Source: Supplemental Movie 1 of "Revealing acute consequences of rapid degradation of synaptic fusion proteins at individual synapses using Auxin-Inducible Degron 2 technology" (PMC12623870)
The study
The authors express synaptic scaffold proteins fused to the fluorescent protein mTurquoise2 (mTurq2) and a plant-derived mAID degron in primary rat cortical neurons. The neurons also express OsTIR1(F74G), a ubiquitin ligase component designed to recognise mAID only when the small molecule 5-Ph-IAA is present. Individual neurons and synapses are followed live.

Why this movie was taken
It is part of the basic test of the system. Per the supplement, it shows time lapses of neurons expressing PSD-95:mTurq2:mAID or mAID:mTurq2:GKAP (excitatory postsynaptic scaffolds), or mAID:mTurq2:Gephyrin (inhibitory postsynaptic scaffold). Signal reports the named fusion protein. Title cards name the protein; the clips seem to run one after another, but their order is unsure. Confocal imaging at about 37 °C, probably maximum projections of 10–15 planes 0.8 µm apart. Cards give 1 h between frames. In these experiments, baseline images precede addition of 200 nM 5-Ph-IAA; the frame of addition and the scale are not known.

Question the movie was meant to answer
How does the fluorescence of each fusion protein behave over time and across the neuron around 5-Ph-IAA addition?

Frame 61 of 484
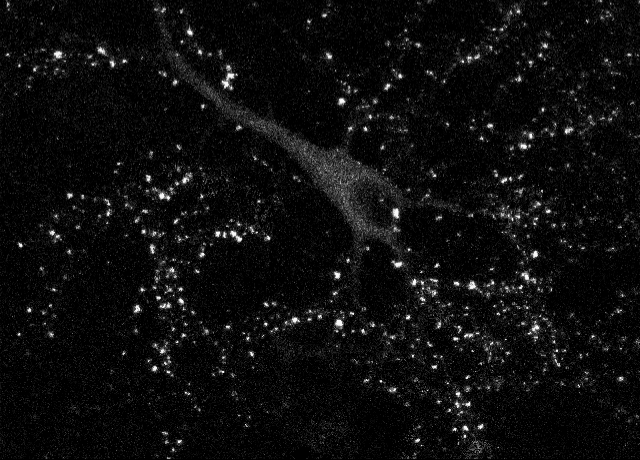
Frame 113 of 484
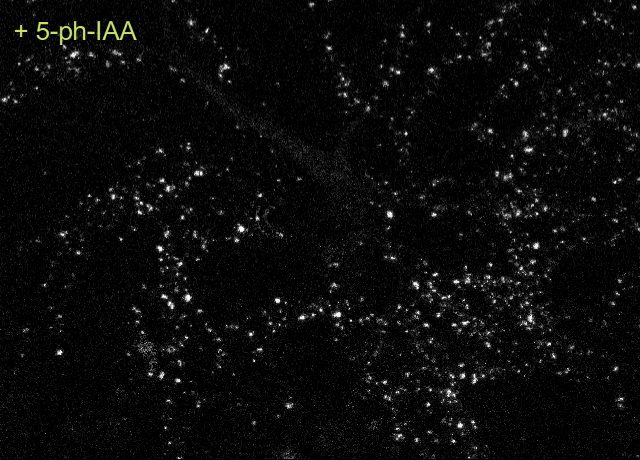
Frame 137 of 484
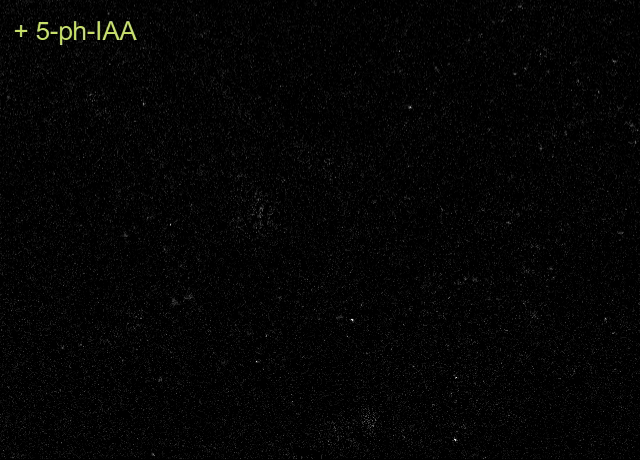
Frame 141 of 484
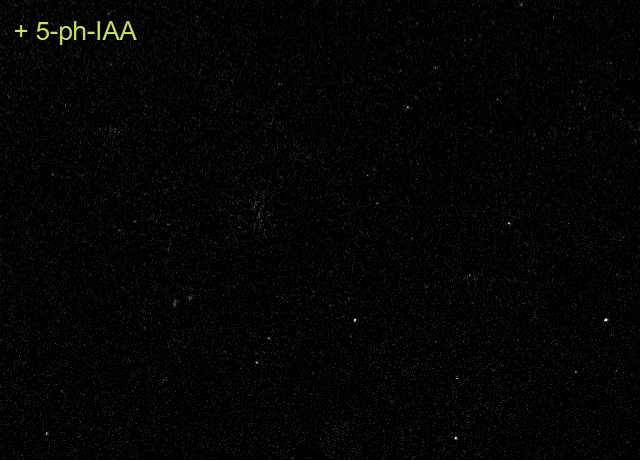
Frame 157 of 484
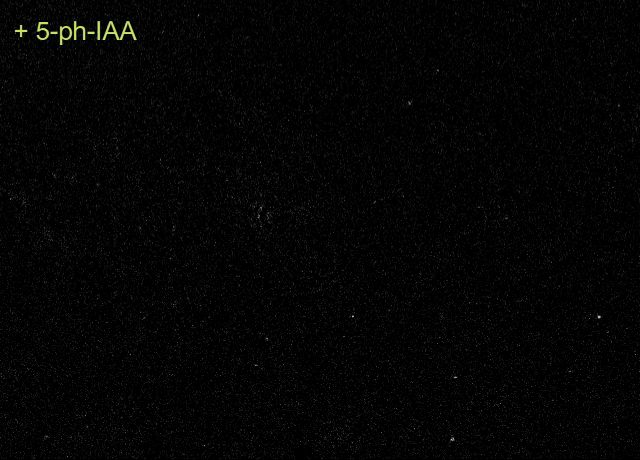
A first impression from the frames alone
Dilute PSD-95 fusion is destroyed well before the synaptic fusion of the same cell. Seen: between the last baseline images and the first image under 5-Ph-IAA (113), the soma falls to about a fifth and its nuclear outline disappears, while most puncta keep about three quarters or more of their signal. Puncta that began no brighter than the soma behave the same way, so the display floor does not explain the gap. Known: PSD-95 is held at synapses by palmitoylation and PDZ contacts. Inference: OsTIR1 or the proteasome reaches free molecules first, and synaptic molecules are shielded or must unbind. The early images would then show a neuron with synaptic scaffold but almost no reserve pool, a state useful for testing what the reserve does.

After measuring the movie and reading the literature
Free scaffold protein vanishes before the synaptic share
In the one nerve cell filmed with tagged PSD-95, the diluted share in the cell body drops by about 70% in the first image after the degrading drug while the synaptic share loses about 20%, a difference the source paper already plots for this same cell.

The observation holds in 1 of 1 PSD-95 neuron. The label is drawn on the last copy of the final baseline image, so frames 112 and 113 span one imaging step. Across it the soma and main dendrite fall to 0.31 (0.27-0.36) and 441 puncta to 0.80 (0.77-0.83); with overlying puncta masked the soma is 0.27. A floor correction would raise it to about 0.40, so 'a fifth' is too low. The split is not clean: a quarter of puncta keep less than 0.59, and 11% less than 0.4.

Display clipping does not explain the gap. Puncta as dim as the soma keep 0.71-0.77, and uniform dimming in a simulation lowers both compartments alike. None of twelve baseline steps resembles it.

The other clips limit the claim. GKAP shows a smaller lead of the soma (0.30 against 0.48). Gephyrin shows none: its puncta fall first (0.67 against 0.77), then both are equal. This corrects my earlier gephyrin numbers, which used a wrong baseline image. Each protein is one cell.

The cause is untested. I favour ordinary accessibility, about 70%: free molecules go at the soluble rate, as cytosolic EGFP does in the authors' control, while synaptic PSD-95 must unbind or is partly hidden. A location effect is a live rival at about 20%: puncta nearest the soma keep 0.58, and proximal synapses lead distal ones in the authors' plot of this cell, although there is no overall distance correlation and the dendrite shaft falls like the soma. Minute-scale images, a binding mutant and a spine-filling reporter would decide.

A neuron with 'almost no reserve' is not shown. A quarter to two fifths of the tagged somatic signal remains, and untagged PSD-95 persists, with its soluble part unmeasured. The idea that later somatic signal reports synaptic release also weakened: removing overlying puncta makes the soma decay somewhat faster than synapses, with overlapping intervals (0.60 against 0.49 per hour), and synaptic rate depends on OsTIR1 level and tag.

The source paper reports the finding. Its text says somatic loss slightly precedes synaptic loss, and Supplementary Fig. 3 plots it for this cell, with two further PSD-95 cells agreeing, 3 of 3. The nearest other paper opened, PMC13300571, describes AID2 sparing ribosome-bound RACK1 while free RACK1 is strongly reduced. The finding is real, printed and largely expected; I score it low.

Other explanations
1) Location, with more OsTIR1/proteasome near the soma: about 20%. FOR: nearest puncta 0.58; proximal leads distal in Cell #1. AGAINST: no overall distance correlation in 334 puncta (rho 0.04, p 0.46) and the dendrite shaft behaves like the soma. Untested: OsTIR1 distribution.
2) Display floor: about 3%. AGAINST: matched puncta and the uniform-dimming simulation. Limit: Gaussian noise model.
3) Focus or projection: about 3%. FOR: nuclear outline lost at the same step. AGAINST: loss persists in all later images, none of 12 baseline steps resembles it, and the authors' measurements agree.
4) Bleaching: about 1%. Soma drifts by about 30% over the whole baseline, never about 70% in one step.
Remainder: unresolved mixtures.

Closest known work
PMC12623870 (source, opened): same result, same cell, plus two further PSD-95 cells; nothing in the observation is left as new.
PMC13300571 (opened in part): AID2 strongly reduces free RACK1-mAID-mClover3 while ribosome-bound RACK1 remains, read as shielding. Same principle and same use as a way to remove a free pool; differs in cell type, complex and method.
PMC9526053 (opened in part): AID degradation in C. elegans depends on protein and compartment; nuclear limits attributed to TIR1 access. No synaptic scaffold.
Search hits not opened: PMC12040315, PMC7659001. No PSD-95 exchange measurement surfaced in checks.
Left as new: only an untested kinetic reading (see novel case).

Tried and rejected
Own error, corrected: in checks the gephyrin series left out the last baseline image (frames 401-404) and counted frame 406, already labelled, as baseline. Their gephyrin ratios (0.23 vs 0.27) are void; a check replaces them. PSD-95 and GKAP were unaffected.
Withdrawn: parallel decay as evidence for release, and the three-protein binding ranking.
Tested and rejected: display floor. The censored fit assumes Gaussian noise and overcorrects late images. Distance gradient: none overall in PSD-95, weak in GKAP (rho 0.19) and gephyrin (rho 0.12; that value used the wrong baseline). Brightness: PSD-95 ratio rises weakly with brightness (rho 0.11, p 0.053), GKAP rho 0.18; ceiling clipping may contribute for the brightest puncta.

